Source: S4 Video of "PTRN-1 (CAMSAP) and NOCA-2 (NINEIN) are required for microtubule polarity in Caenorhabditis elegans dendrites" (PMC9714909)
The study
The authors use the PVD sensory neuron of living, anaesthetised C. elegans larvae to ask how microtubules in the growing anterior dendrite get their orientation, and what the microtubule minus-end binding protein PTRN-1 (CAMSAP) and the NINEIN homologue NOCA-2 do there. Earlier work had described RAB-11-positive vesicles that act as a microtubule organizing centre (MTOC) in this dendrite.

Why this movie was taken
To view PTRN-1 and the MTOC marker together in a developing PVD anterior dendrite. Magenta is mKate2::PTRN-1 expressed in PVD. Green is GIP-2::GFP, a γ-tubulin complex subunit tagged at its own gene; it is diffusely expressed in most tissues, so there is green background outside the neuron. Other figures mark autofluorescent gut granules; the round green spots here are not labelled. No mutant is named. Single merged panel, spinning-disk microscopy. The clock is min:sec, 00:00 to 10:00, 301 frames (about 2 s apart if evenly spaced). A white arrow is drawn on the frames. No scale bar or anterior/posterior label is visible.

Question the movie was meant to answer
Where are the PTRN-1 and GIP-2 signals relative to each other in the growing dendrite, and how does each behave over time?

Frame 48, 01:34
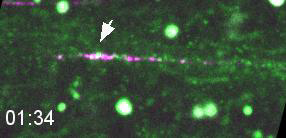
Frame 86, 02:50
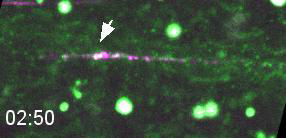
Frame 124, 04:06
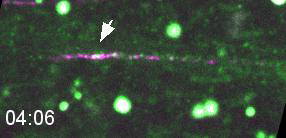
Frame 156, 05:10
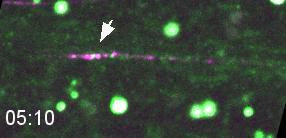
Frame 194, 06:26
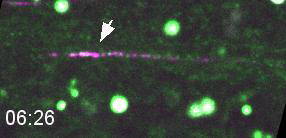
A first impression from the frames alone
Recurring creep of tip-side minus-end-marker spots toward the MTOC. Frames: spots containing PTRN-1, sometimes with GIP-2, creep toward the cluster in at least three episodes (about 01:24-05:04, 05:30-06:42, 07:18-07:42), at times against tissue drift, and some merge with the stretch. A later spot (about 09:44-10:00) stays put. Inference: short microtubules may slide toward the cell body, actin retrograde flow may carry them, or dynein on the MTOC may reel minus ends in. The background explains an advancing MTOC but not material repeatedly returning to it from ahead.

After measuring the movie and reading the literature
Tip-side microtubule-end spots creep back toward the organizer
In one growing worm dendrite, two spots of a protein that marks the minus ends of microtubules crept about 1 to 1.5 micrometres backward toward the microtubule-organizing cluster, while the cluster itself moved forward to meet them.

What is untested comes first: this movie has no tubulin, actin or membrane label, no motor mutant, and is one neuron. So no mechanism is shown here, and nothing below extends beyond two secure spots in that neuron.

The first reader saw PTRN-1 spots, which mark microtubule minus ends, creep from the tip side to the organizing cluster in at least three episodes. Two hold up. One bright spot moved 13 px toward the cluster between frames 42 and 188, about 1.4 um at about 0.36 um/min using the Fig 4K bar; all six tissue granules, taken singly, give the same direction. A fainter spot moved at about 0.6-0.7 um/min over frames 163-214. The third episode begins where the second ends, across the jump in green gain, and unseeded tracking does not recover it as a separate spot. A late spot was still, as reported.

Tracking without seeds found 3 of 4 tip-side tracks moving rearward and none forward, against 5 rearward and 7 forward of 17 on the cell-body side. That difference is not significant. Spot 1 also turned tipward over frames 161-188, along with the cluster, before it was absorbed. The meeting has two sides: the cluster advanced about 18 px.

The likeliest cause, by inference, is the regrouping already described in this neuron: the cluster scatters when it advances, and dynein is needed to gather it. In S5 a distal RAB-11/NOCA-2 spot moved 4.5-6.6 px rearward in about a minute past nearly still granules, which fits, but that movie has no PTRN-1. Against it, the creep is slow for a free motor. Sliding of short microtubules would match the 0.53 um/min flow seen with CAMSAP3 in rat neurites, but that flow fills the neurite and here the shaft does not flow. Wandering of loosely held spots and actin flow are also open.

The paper partly has this: Fig 4K plots the first streak and the start of another, but the text passages read report only forward movement together, and the response letters add nothing. What may be left as new is that PTRN-1 spots ahead of this MTOC can move back to it; a limited search found no paper saying so. More neurons with both markers would have to show it before mechanism is asked. Then photoconverted tubulin ahead of the cluster, in dynein and actin perturbations, would separate the readings.

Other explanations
1. Local rearward sliding of short microtubules with PTRN-1 at their minus ends. Probability 0.22. FOR: 0.53 um/min flow followed with CAMSAP3 in rat neurites, similar speed. AGAINST: no tubulin seen; no common rearward flow in the shaft (5 of 17 rearward, 7 forward).
2. Random wandering of loosely anchored PTRN-1 spots, noticed because two went the same way. Probability 0.15. FOR: tip against shaft not significant; shaft spots wander at up to about 2 px/min; the authors call distal puncta less anchored. AGAINST: 13 px over nearly 5 min is sustained.
3. Actin flow or retraction of a tip process. Probability 0.12. FOR: no tip marker. AGAINST: faint PTRN-1 signal stays ahead of spot 1, though near noise.
4. Minus-end growth, treadmilling or biased exchange. Probability 0.05. FOR: cannot be separated without tubulin. AGAINST: a compact spot persists.
5. Drift or warping. Probability 0.01. AGAINST: six of six landmarks agree for spots 1 and 2, and Fig 4K shows the streak.

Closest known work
Nearest opened: PMC7375809 (Liang 2020; passages). Same: PVD anterior dendrite, GIP-2 cluster that scatters on advance and is refocused, dynein needed. Differs: no PTRN-1 in the passages read, GIP-2 movement called unidirectional. What is left as new is only that PTRN-1 spots ahead of the cluster can move back to it.
PMC9635824 (Schelski and Bradke 2022; passages opened): CAMSAP3 marks and microtubules flow to the soma at 0.53 um/min by dynein. Differs: rat neurons, whole neurite, not toward a tip MTOC.
PMC12718633 (passages opened): stable microtubules flow rearward at median 0.15 um/min and slide. Differs: rat culture, other marker.
PMC9635826 (abstract opening only): retrograde microtubule flow in developing neurons.
PMC9714909 (source; opened): plots the streak, does not discuss it.

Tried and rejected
Drift as the cause: rejected, six landmarks singly. Flow of the whole dendrite: rejected, mixed signs. Three independent episodes: not upheld, spot 3 is ambiguous. Tip-against-shaft bias: not significant. S5 movement of 14 px, given in my first draft: withdrawn, the tracker switched objects; 4.5-6.6 px stands. Tip withdrawal from faint PTRN-1 edge: too noisy. Shaft track sh115: jumped ridges, dropped. Counting tracks in Fig 4I: too dense.

